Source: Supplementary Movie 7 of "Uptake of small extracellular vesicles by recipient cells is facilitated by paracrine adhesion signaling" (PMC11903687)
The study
The authors use live imaging, including single-particle and super-resolution microscopy, to examine how small extracellular vesicles (sEVs) from tumour cells interact with cultured recipient cells, and test whether they affect signalling in those cells.

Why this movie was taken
It is the sEV-addition recording in a set of calcium experiments; a separate control received buffer (HBSS) only. The cells are PZ-HPV-7, a human prostate epithelial line, loaded with the calcium indicator dye Fluo-8H (title card: "Fluo-8 AM"), which is brighter when intracellular calcium is higher. Single greyscale confocal panel; the sEVs themselves are not shown in a separate colour. Unlabelled sEVs from PC-3 human prostate cancer cells are added 2.5 min after the start; the green "+sEV" label refers to this. The caption says ionomycin, used to obtain a reference signal at high calcium, is added at 20 min. The yellow clock appears to be min:s. Recorded at 0.05 Hz (one image every 20 s), replayed at 30 Hz. Scale bar 20 µm. The file opens with a title card.

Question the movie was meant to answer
Does intracellular calcium in the recipient cells change after sEVs are added, and if so, when and in which cells?

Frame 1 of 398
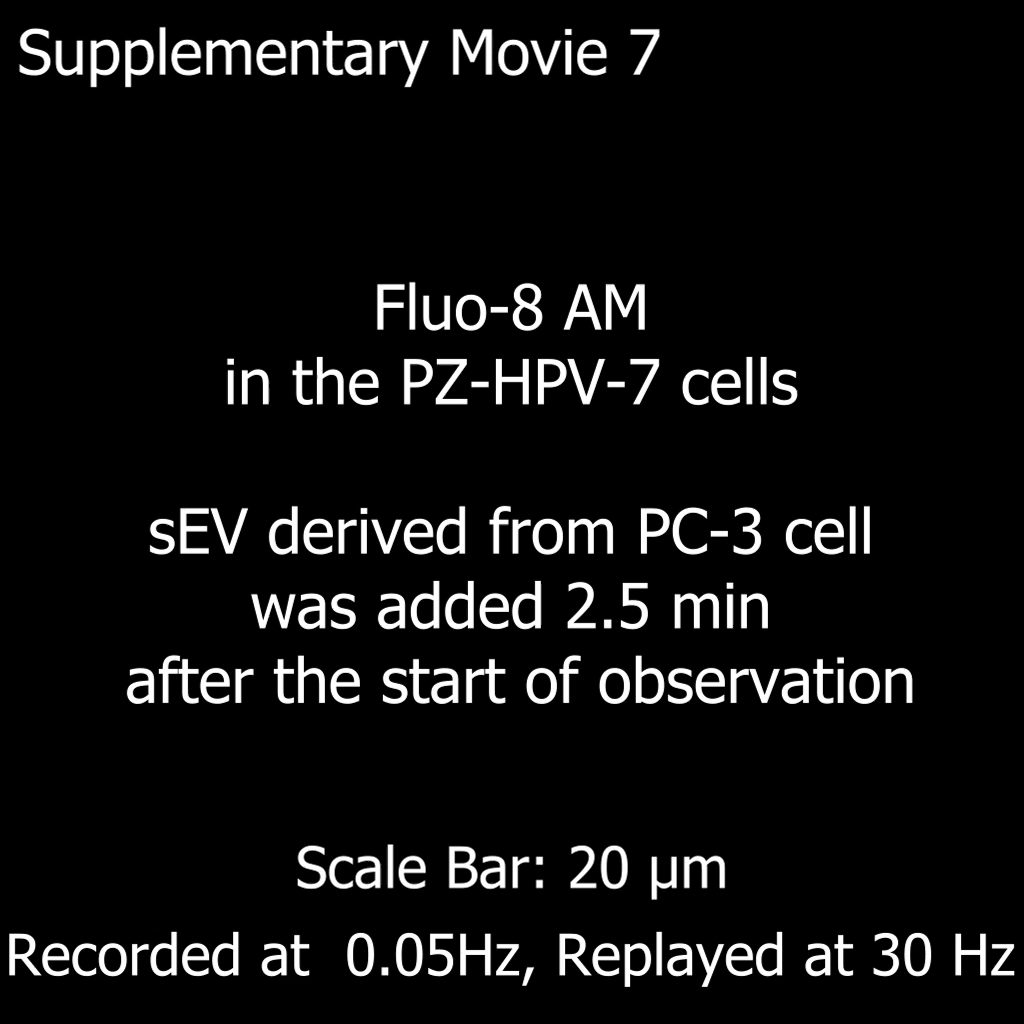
PZ-HPV-7 cells are prostate epithelial cells, and here they act as recipients for vesicles shed by PC-3 prostate cancer cells. Epithelial cells generally hold resting cytosolic calcium near 100 nM, with pumps moving it out across the plasma membrane and into the endoplasmic reticulum. Receptor or adhesion signalling can break that balance: phospholipase C makes IP3, IP3 receptors release the ER store, and plasma-membrane channels then let calcium in. The Fluo-8 dye enters as a membrane-permeant AM ester, is trapped when cellular esterases cleave it, and brightens as it binds calcium.

The experiment asks whether sEVs, added at 2.5 min, trigger such a rise. Adhesion molecules on the vesicles could plausibly engage receptors at the cell surface, and a response within minutes would fit surface signalling more easily than slow cargo delivery, though timing alone would not prove it. Adding fluid can also stimulate cells mechanically, hence the separate HBSS control. Ionomycin, which carries calcium across membranes without receptors, later gives a high-calcium reference. With one image every 20 s, brief spikes could be missed.

The cells' state is still unknown, because this frame is only the title card; their resting calcium must be judged from the images before 2.5 min.

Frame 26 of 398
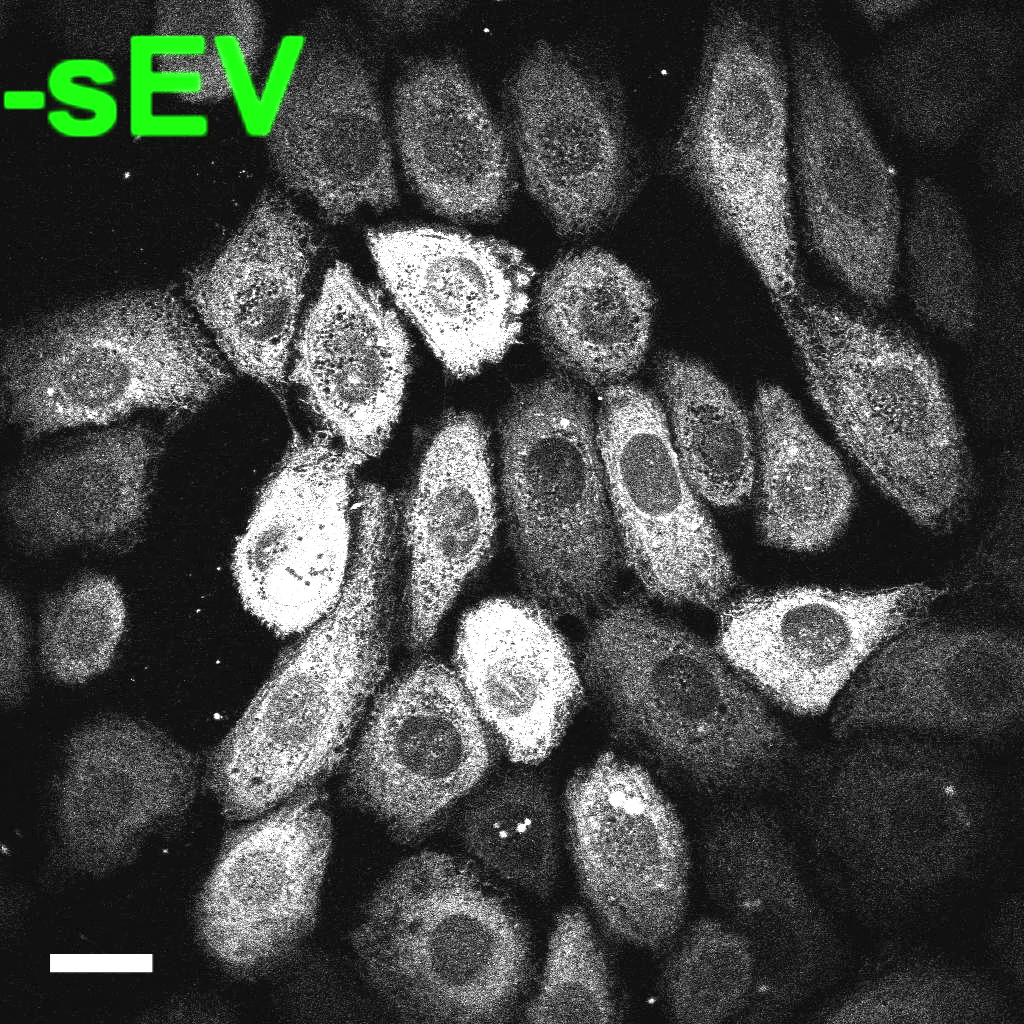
Before any vesicles arrive (the label still reads "-sEV"), the PZ-HPV-7 cells differ widely in Fluo-8 signal, and this sets the baseline for the experiment. A few compact cells are near saturation, while their flatter neighbours are dim. Some may have high resting calcium, perhaps because they are stressed or spontaneously active, but Fluo-8 reports at a single wavelength, so cell thickness, dye loading and esterase activity could equally explain the spread. Each cell therefore has to be compared with itself over time, and the brightest have little room to show a further rise.

The dye fills the cytosol and is often weaker in the nucleus. Small dark spots around many nuclei are probably vesicles or lipid droplets that exclude it, while the intense clusters in a few cells are probably dye trapped in organelles. The cells form a loose, incomplete sheet, leaving much of their surface open to the medium. One image cannot show whether calcium is steady.

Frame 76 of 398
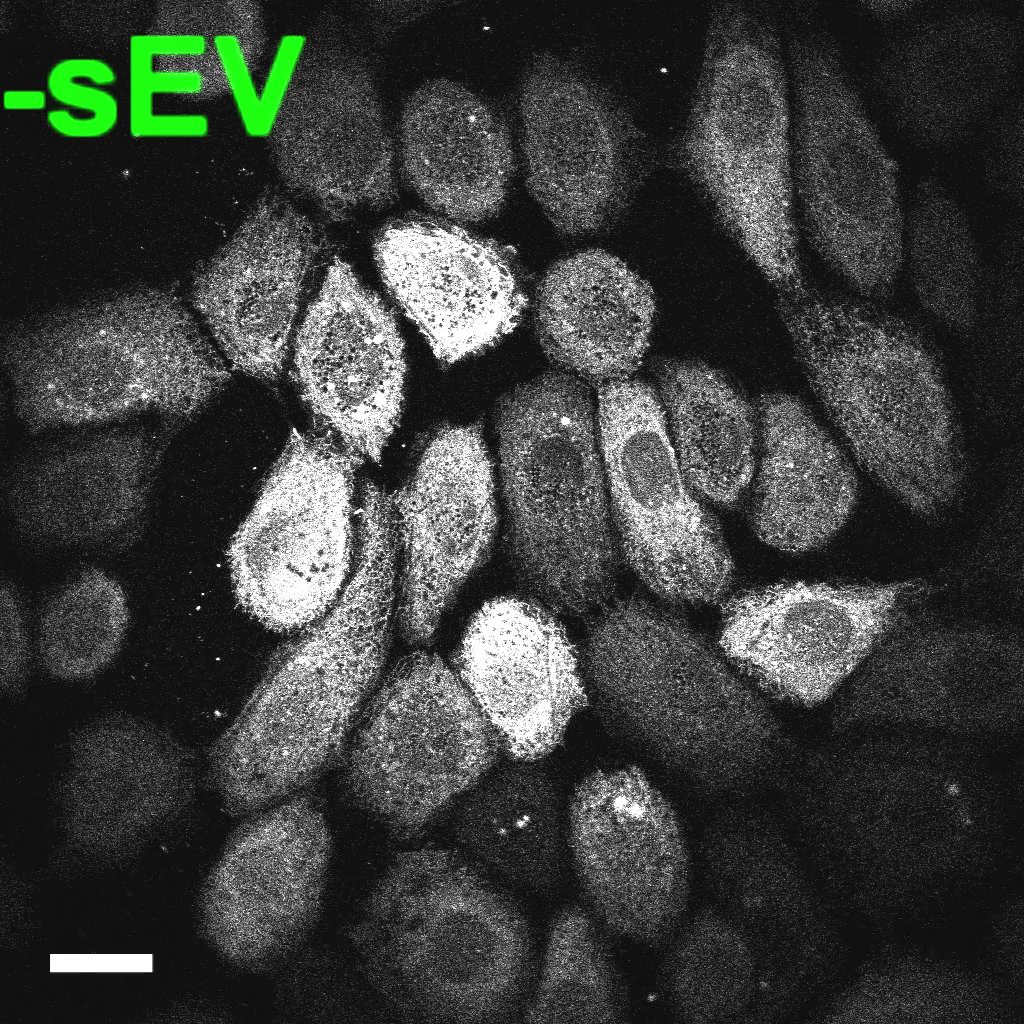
Resting calcium looks stable in most PZ-HPV-7 cells before any vesicles arrive, but two cells fire brief spontaneous transients, one after the other. First the brightest compact cell fires: Fluo-8 signal fills its nucleus until it blends with the saturated cytosol, then the nucleus reappears in the next image. In that next image an elongated cell in the middle of the sheet fires, its nuclear signal roughly doubling before falling back, while one cell of the upper right pair shows a weaker rise. Calcium passes readily through nuclear pores, so a cytosolic rise would reach the nucleus. IP3-driven store release cleared by pumps is a likely cause, though brief influx would look similar.

The cells touching each firing cell stay unchanged and no wave spreads, so these events look cell-autonomous. BAPTA-based dyes can themselves provoke spikes in some neurons (PMC2835761), so part of this activity could come from loading. Any sEV effect must exceed this background. The compact cell's pulse shows that its nucleus still reports calcium although its cytosol is saturated.

At the end, many cells dim and their nuclei blur together, most likely a focal shift rather than a shared calcium fall.

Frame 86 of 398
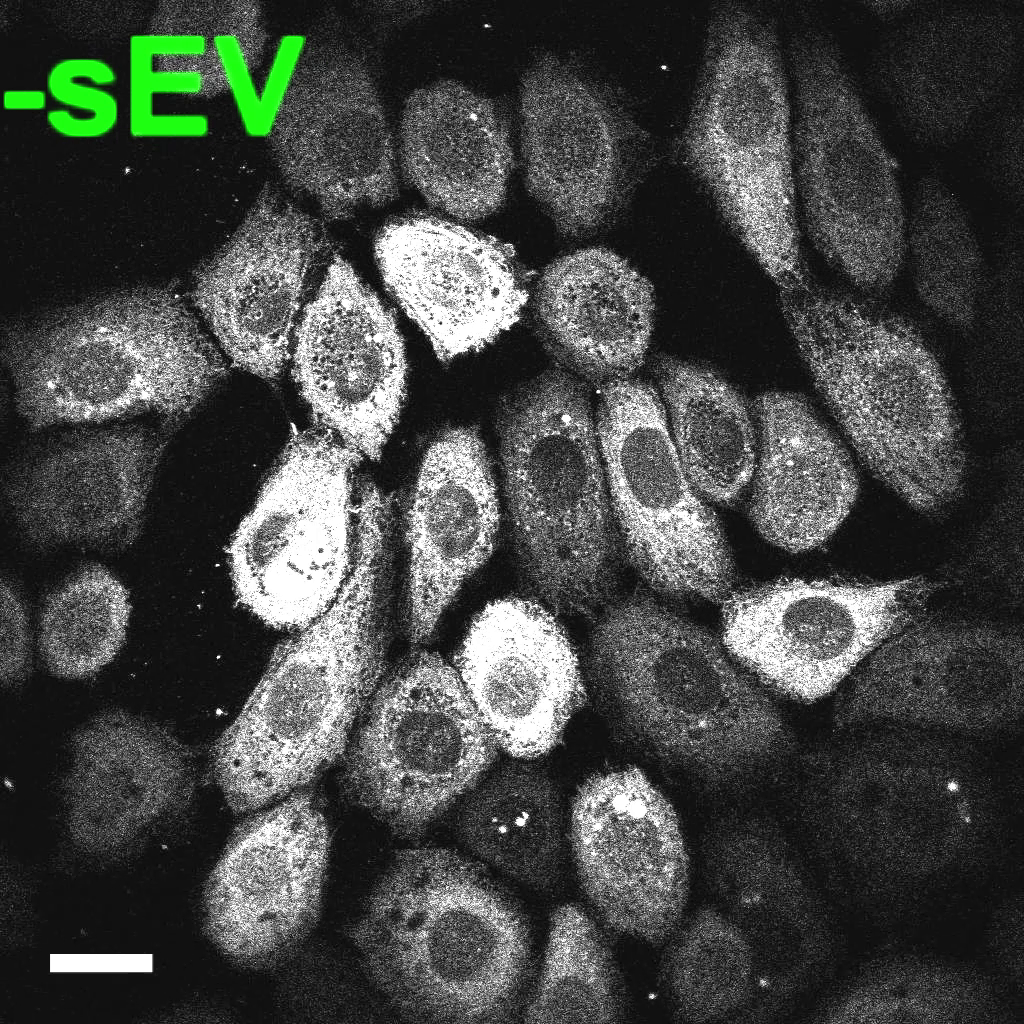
The PZ-HPV-7 cells are still without sEVs, and no cell shows a clear calcium rise. Many look brighter, but their nuclei become sharp ovals darker than the surrounding cytosol, and dark vesicles or droplets reappear. A cytosolic calcium rise should also reach the nucleus, as in the earlier transient. Instead, the mesh-like cell surface gives way to the cell interior almost everywhere at once, supporting the earlier reading that focus had shifted, not that calcium had fallen. A small calcium change could be hidden in this shift, so baseline comparisons need matching focal planes.

The new plane also bears on the unequal Fluo-8 signal. One compact cell remains far brighter than the polygonal cell touching it, although both nuclei are in focus. Thickness alone is therefore a weaker explanation, leaving dye content or resting calcium. The compact cell's dimmer nucleus hints that some dye is probably trapped in cytoplasmic organelles, which would not report cytosolic calcium faithfully.

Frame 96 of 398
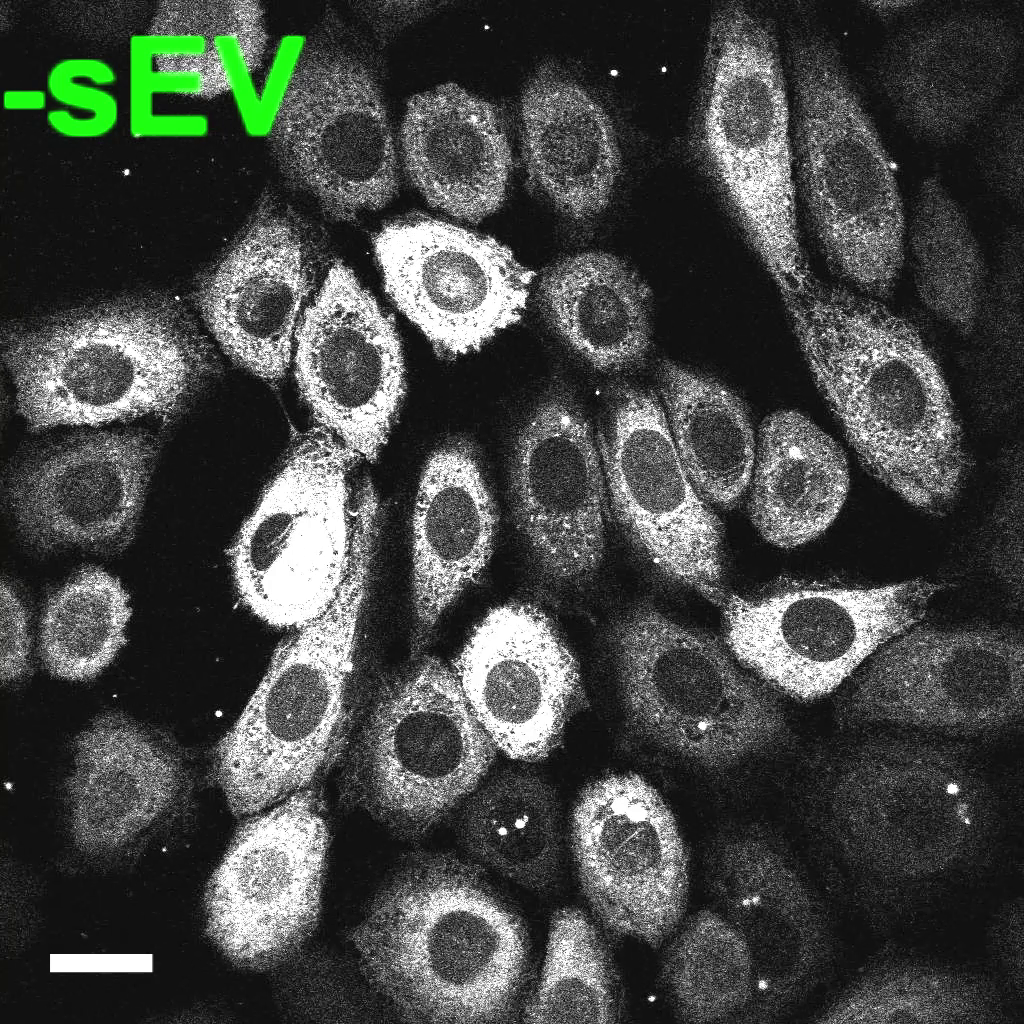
The PZ-HPV-7 cells still have no sEVs and show no sheet-wide calcium rise. Their nuclei become darker relative to the cytosol in almost every cell, in one abrupt step, whereas the spontaneous transients seen earlier filled the nucleus with Fluo-8 signal. The confocal section has moved again and now cuts through mid-nucleus. Many cells also look narrower, so it has probably risen from their spread bases, and the mesh seen earlier may have been the basal surface.

The dark vesicles or droplets that overlapped one nucleus disappear, so they probably lie beneath it. In another cell a thin bright line crosses the nucleus, probably a fold of the nuclear envelope holding dye-filled cytoplasm. The brightest cell's nucleus is squeezed to one side by an intense cytoplasmic mass.

Cells around the margin of the sheet, including one near its lower edge, brighten together in both nucleus and cytosol, while nuclei in the centre of the sheet darken. This graded pattern fits a tilted or shifted focal plane better than several margin cells firing at once.

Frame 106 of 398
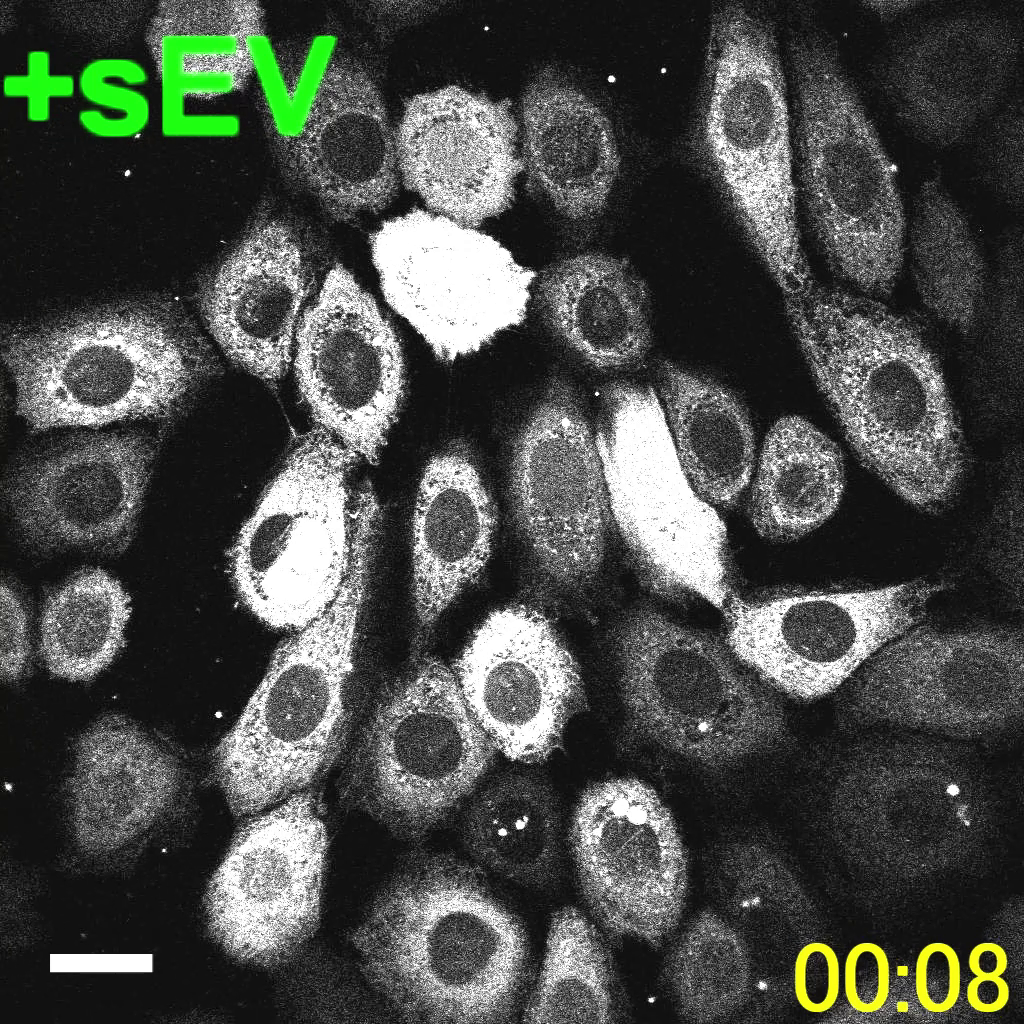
A subset of PZ-HPV-7 cells raises intracellular calcium in the first new image after sEVs are added. A compact bright cell and the elongated mid-sheet cell fill with saturated Fluo-8 signal that hides their nuclei. The cell touching each one brightens more modestly, its nuclear signal at least doubling. Most other nuclei stay sharp and dark, so this is not another focal shift. The compact cell's nucleus had been only partly saturated, so its dye could still respond, which weakens sustained high calcium as the reason for its brightness.

The speed fits a surface-triggered signal, perhaps IP3-driven store release or channel influx, better than slow cargo delivery. The responders' pairing could reflect gap-junction or ATP signalling between neighbours, but no spreading is resolved. The clock reads 8 s, though 20 s sampling limits how precisely onset can be timed. Four cells responding at once exceeds the baseline, where strong transients came one cell at a time. The elongated cell is one of those that had already fired spontaneously, so its rise alone would prove little. Mechanical stimulation by added fluid remains possible without the HBSS control.

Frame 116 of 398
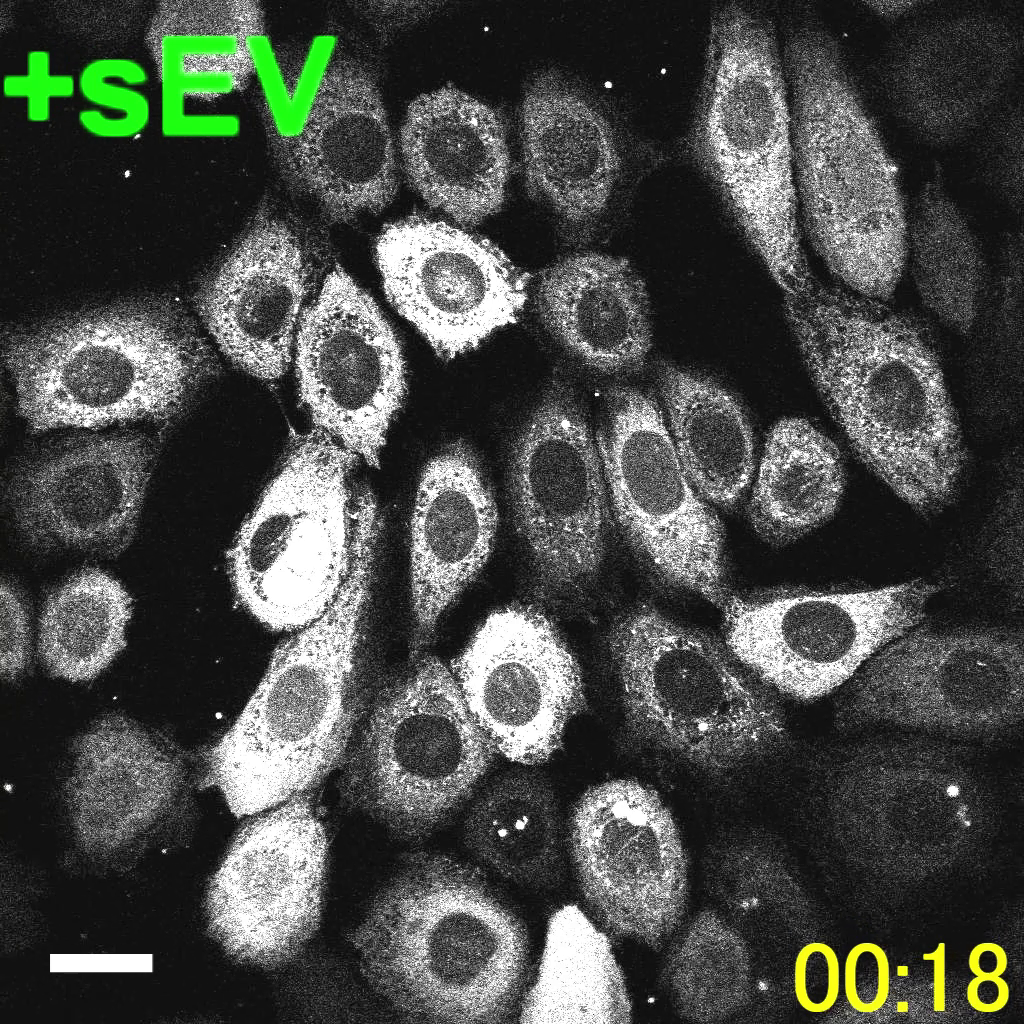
The calcium response to sEV addition is transient and staggered from cell to cell. Both strong responders leave saturation, their nuclei reappear close to the pre-addition level, and their weaker partners regain dark nuclei. This recovery argues against lasting membrane leak. Calcium is probably being pumped back into the ER and out of the cell as release or entry channels close.

Meanwhile, new cells fire. A cell at the lower edge saturates and loses its nuclear outline. A long cell in the upper right pair brightens moderately, its nuclear signal about doubling. In an elongated cell of the lower left chain the rise saturates the lower end, reaches the nucleus more weakly and leaves the arm beside the brightest cell little changed, so it is probably a calcium wave caught partway or a local release. None of these cells touches the first strong responders, so a simple gap-junction wave from them now looks less likely. Cells may differ in vesicle contact or IP3 threshold, although diffusing ATP could also stagger onset. Late firing fits a single mechanical jolt less well, but does not exclude it. Only one new image spans this interval, so peaks and exact durations are unresolved.

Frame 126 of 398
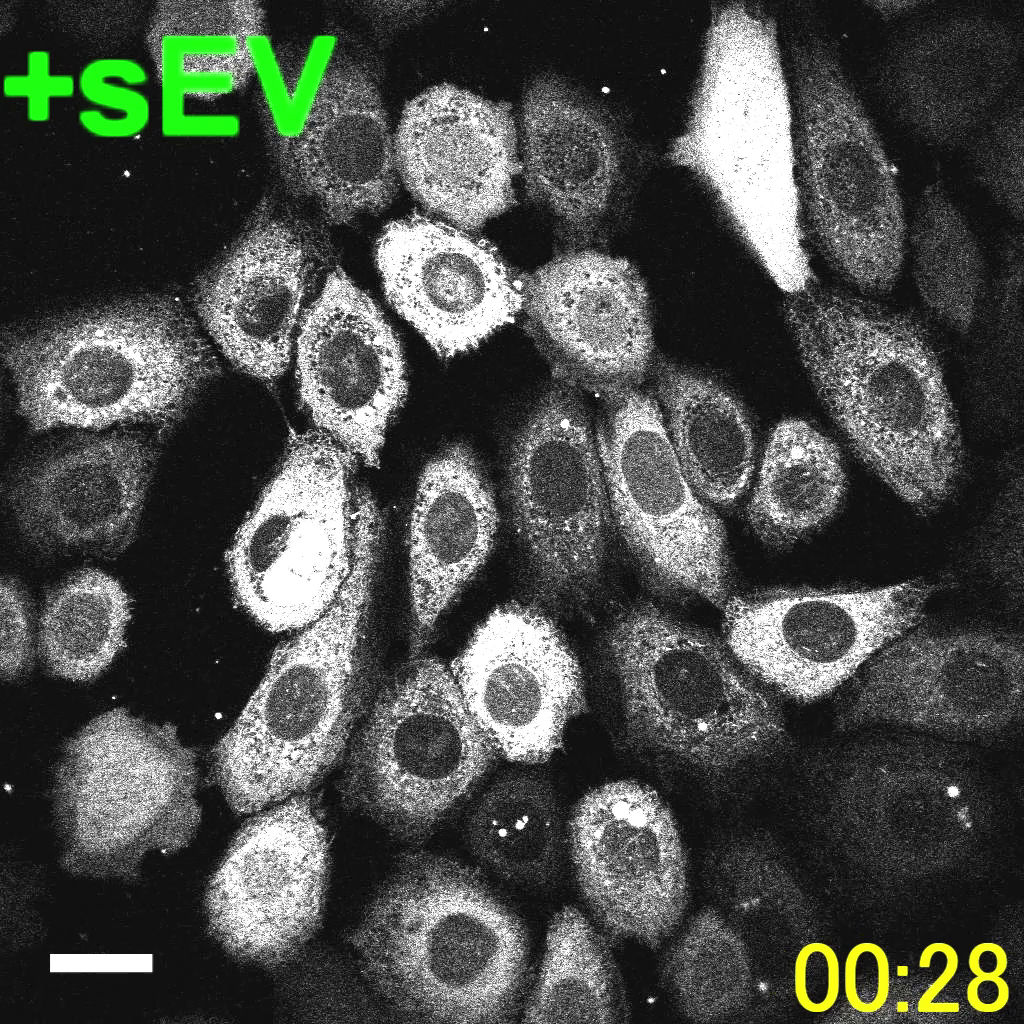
The calcium response keeps moving through the PZ-HPV-7 population, and one early responder already fires again. The top-row cell that brightened beside the compact cell in the first post-addition image, then recovered, rises a second time to about the same level. In the upper right pair, the cell that fired last regains a dark nucleus while its partner saturates with Fluo-8 signal. The round cell near the compact cell and a flatter cell near the lower left margin also brighten, their nuclei nearly blending into the cytosol. The lower-edge cell and the elongated lower-left one fall back, so their calcium is cleared within about one sampling interval.

The pair's alternation could reflect a signal passed between neighbours, or just different delays. The flat lower-left cell likewise fires one image after the elongated cell it touches by thin processes, whose near end had saturated. Gap-junction or ATP signalling is therefore possible there, and ATP released by stressed cells does drive calcium waves in prostate PC3 monolayers (PMC2857883). Vesicles reaching cells at different times or unequal receptor or IP3 sensitivity would also fit. Refiring makes a single mechanical jolt less likely as the sole cause. Most cells remain unchanged, so focus is not responsible.

